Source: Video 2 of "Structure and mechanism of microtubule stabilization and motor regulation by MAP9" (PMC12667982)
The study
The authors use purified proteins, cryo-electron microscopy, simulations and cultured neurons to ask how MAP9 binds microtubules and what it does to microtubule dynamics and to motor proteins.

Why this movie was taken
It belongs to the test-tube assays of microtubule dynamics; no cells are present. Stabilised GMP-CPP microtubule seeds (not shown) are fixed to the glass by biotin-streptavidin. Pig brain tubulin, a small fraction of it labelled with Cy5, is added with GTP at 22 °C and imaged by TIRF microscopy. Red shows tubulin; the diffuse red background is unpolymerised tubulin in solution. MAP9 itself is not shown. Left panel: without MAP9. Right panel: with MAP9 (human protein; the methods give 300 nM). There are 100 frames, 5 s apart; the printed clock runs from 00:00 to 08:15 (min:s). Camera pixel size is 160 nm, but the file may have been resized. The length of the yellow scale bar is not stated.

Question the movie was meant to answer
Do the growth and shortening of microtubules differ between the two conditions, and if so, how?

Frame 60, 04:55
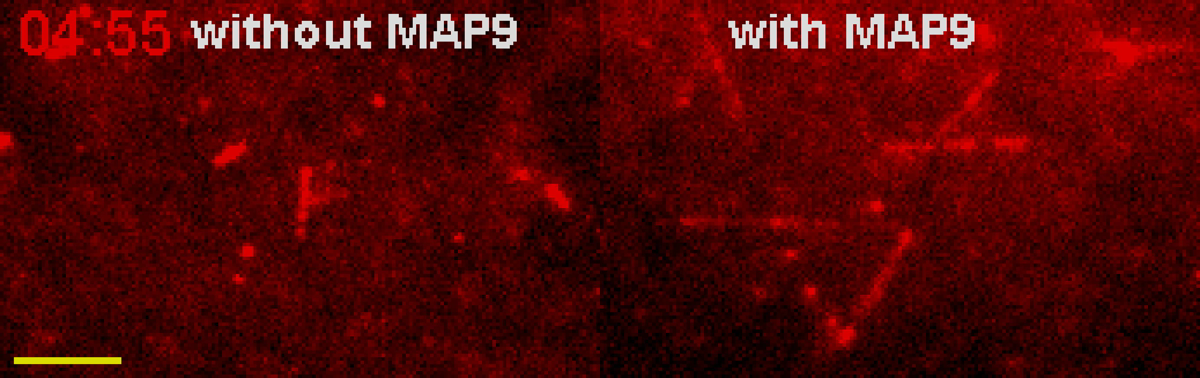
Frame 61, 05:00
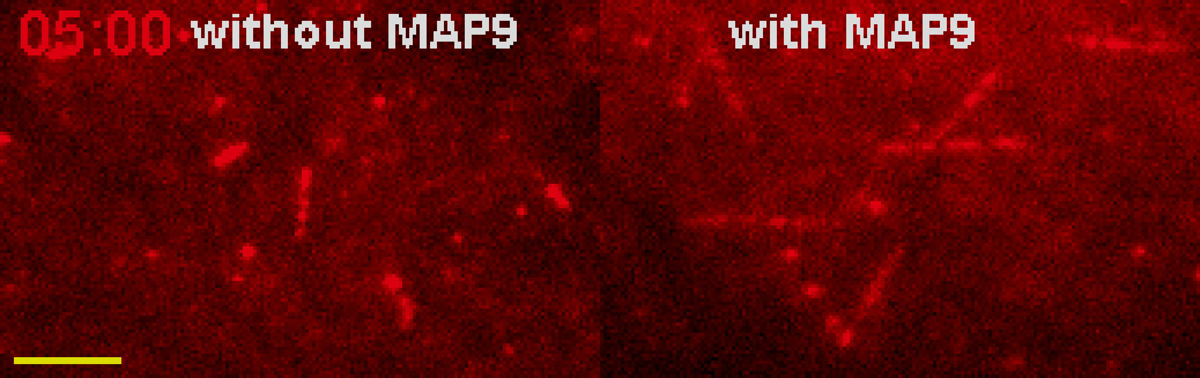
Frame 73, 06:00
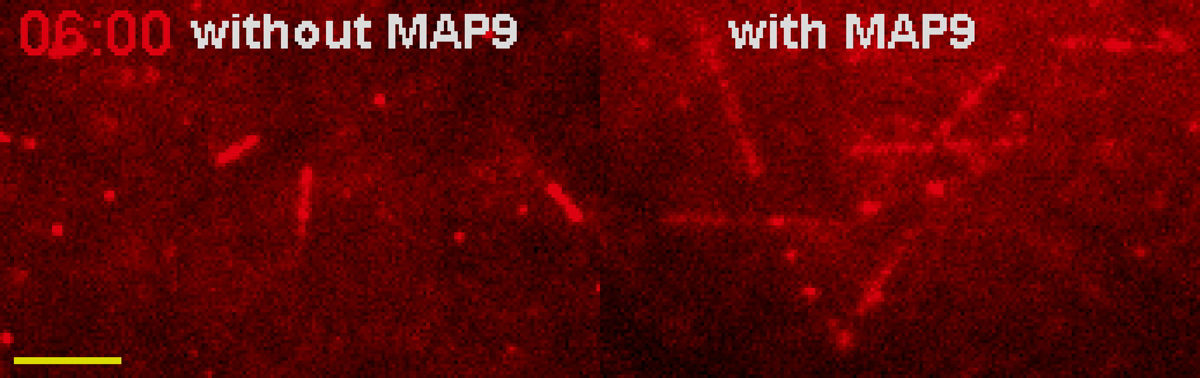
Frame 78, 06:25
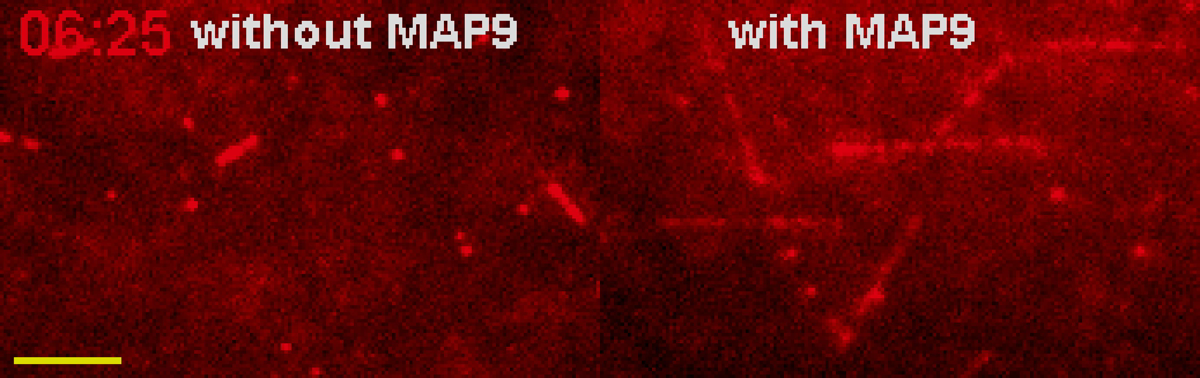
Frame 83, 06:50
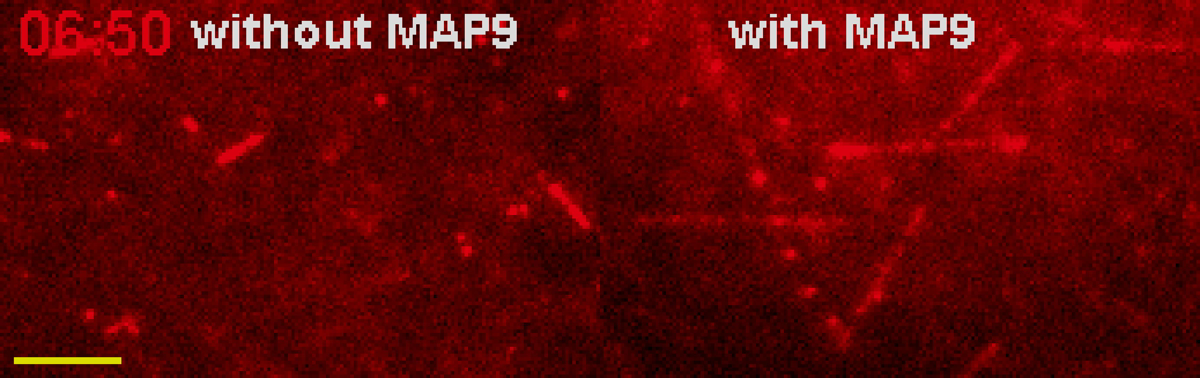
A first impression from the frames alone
Stalled ends collapse without MAP9 but can stay stalled for more than 80 s with it. Seen: without MAP9, the central microtubule's growing end hardly moves from about 04:55 to 06:00 and is then lost. The right-edge rod's growing end hardly moves from about 06:50 to 08:10 and then loses its lower half. With MAP9, the upper-left and upper central leading ends stop at about 06:20-06:25 and keep most of their length to 08:15. Established knowledge: slowing and cap loss often precede catastrophe. Inference: besides speeding growth, MAP9 may uncouple stalling from catastrophe by stabilising a slow or weakly capped end. The notes count catastrophes but do not compare what follows a stall. The sample is very small, and the last control loss is seen only in one dim frame.

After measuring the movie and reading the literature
Stalled microtubule ends still fail with MAP9
Microtubule ends that stop growing for about a minute or more lost length in three of four cases without MAP9 and in one or two of three cases with it, so this movie does not show that MAP9 protects stalled ends, and it is too small to rule that out.

The decisive test, the chance of failure per second of stall in many microtubules with a cap marker, cannot be run on this movie. What can be done is to follow every clear stall.

A growing microtubule end that stops adding tubulin is expected to lose its cap and collapse. The first reader proposed that MAP9 breaks this link. I fitted the leading ends of twelve microtubules, six per panel.

The stalls are real. Growing ends advanced at about 0.5-0.7 um/min without MAP9 and 0.9-1.4 with it. Seven ends then stood nearly still for about a minute or more.

Without MAP9, three of four stalls ended in loss: the early and central microtubules disappeared, and the right-edge one lost 1.4 um in the last, dim frame. The fourth, a small rod at the left edge, stayed whole for more than 80 s.

With MAP9, one of three clearly failed. The lower microtubule, not listed by the reader, stalled for about 90 s, lost 1.1 um in one 5 s step, and regrew from about frame 72. The upper central end, cited as protected, retracted 0.6 um. The upper-left end stayed.

Per minute of stall this is 0.55 losses without and 0.50 with MAP9, ratio 0.90, interval 0.08-7.9. Counting choices matter: ignoring the 0.6 um retraction gives 0.39, and using only the reader's four ends gives two losses against none (p = 0.21). Both lean toward protection; dropping the dim-frame loss leans the other way (1.35). No variant is close to significant. The movie therefore neither shows nor excludes protection, but it does contain a MAP9 counter-example and a control counter-example.

The lower loss looks like true loss and rebuilding, because the label pattern changed only in the lost part. That test is imperfect: one of four stretches that were never lost also failed it. Breakage cannot be excluded. The MAP9 losses were short, but there are only two, and the lower one was faster than the slope in the paper's washout kymograph, so slower shrinkage is not an adequate explanation for it.

The paper reports fewer catastrophes with MAP9, though not zero (Fig. 2b); I found no analysis of stalls. Protection of stalled ends is already documented for CLASP (PMC6035287), and slow phases before catastrophe are known (PMC4829430). No other movie is a dynamics assay.

Verdict: stalls confirmed; uncoupling by MAP9 not supported; cause and cap state untested.

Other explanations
1. MAP9 uncouples stalling from catastrophe (first reader). For: upper-left end intact for about 80-100 s; two counting choices lean this way. Against: the lower MAP9 MT stalls and loses 1.1 um in 5 s; one control rod also holds >80 s. A weaker, partial protection is not excluded. About 15%.
2. MAP9 limits how far a failed end shrinks (arrest or rescue). For: both MAP9 losses stopped (1.1 and 0.6 um) and 1 of 2 visibly regrew; 2 of 3 control losses went to disappearance. Against: n = 2; the third control loss is cut off by the movie's end; and the lower MAP9 loss was fast, at least 13 um/min. Fig. 2c's MAP9 washout slope, read by eye with its scale bars, is only a few um/min, so slow washout shrinkage does not explain this event. About 30%, compatible with the best explanation.
3. Optical: tip leaves the TIRF field, dark label gaps, or a bright tip patch bleaches or detaches. For: label is patchy, and stalled MAP9 tips are brighter than shafts (51 vs 10, 58 vs 26, 61 vs 33), though the control central tip is too (91 vs 54). Against, lower MT: profile before versus after correlates 0.82 in the retained part but -0.71 in the lost-and-regrown part (before loss that part correlated 0.95 with itself), as if lattice was replaced. Caveat: one never-lost stretch also gave -0.29 (three others 0.70-0.96), so this test can misfire. About 15% for the lower MT, 30% for the retraction.
4. The lower MT snapped; cannot be separated from shrinkage at 5 s per frame. About 15%.
5. Dim frames make the losses: only the right-edge loss rests on one; the others persist in normal frames. About 3%.

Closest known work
Nearest: PMC6035287 (Aher et al. 2018, CLASP; opened at passages). TOG2-S gives pauses or very slow growth up to about 60 s, and CLASP suppresses catastrophes of ends stalled at barriers. Same: the idea that a protein lets an end slow without failing. Differs: other protein, EB markers, many events. Nothing is left as new here beyond applying the question to MAP9, and the movie does not answer it.
PMC12667982 (source, opened): fewer catastrophes with MAP9; no stall analysis found.
PMC4829430 (Duellberg et al. 2016, opened at passages): a slow phase precedes catastrophe after tubulin washout; longer caps are more stable. Differs: washout, no MAP9.
PMC8798045 (SSNA1, opened at passages): less catastrophe and shrinkage, more rescue; resembles the regrowth of the lower MT.
PMC8798059 (CKAP2, opened at passages): faster growth, catastrophe suppressed; no stall outcome in the passages read.

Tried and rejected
First kymograph lines missed several microtubules and were redrawn. An automatic 45 s slope threshold was too noisy for MAP9 ends. Brief or incomplete slowings were excluded from the main count: control mid-left (0.13 um/min) and small upper-left (about 40 s), MAP9 centre-left and the regrown lower end; including them barely changes the ratio. The upper-right MAP9 pause at about frames 24-44 was looked at frame by frame and left ambiguous: label gap, passing spots and real retraction cannot be separated. The bright-tip idea was dropped because a control tip is bright too. Withdrawn from my first draft: that the short MAP9 losses are expected from slower washout shrinkage; the lower loss was too fast for that.

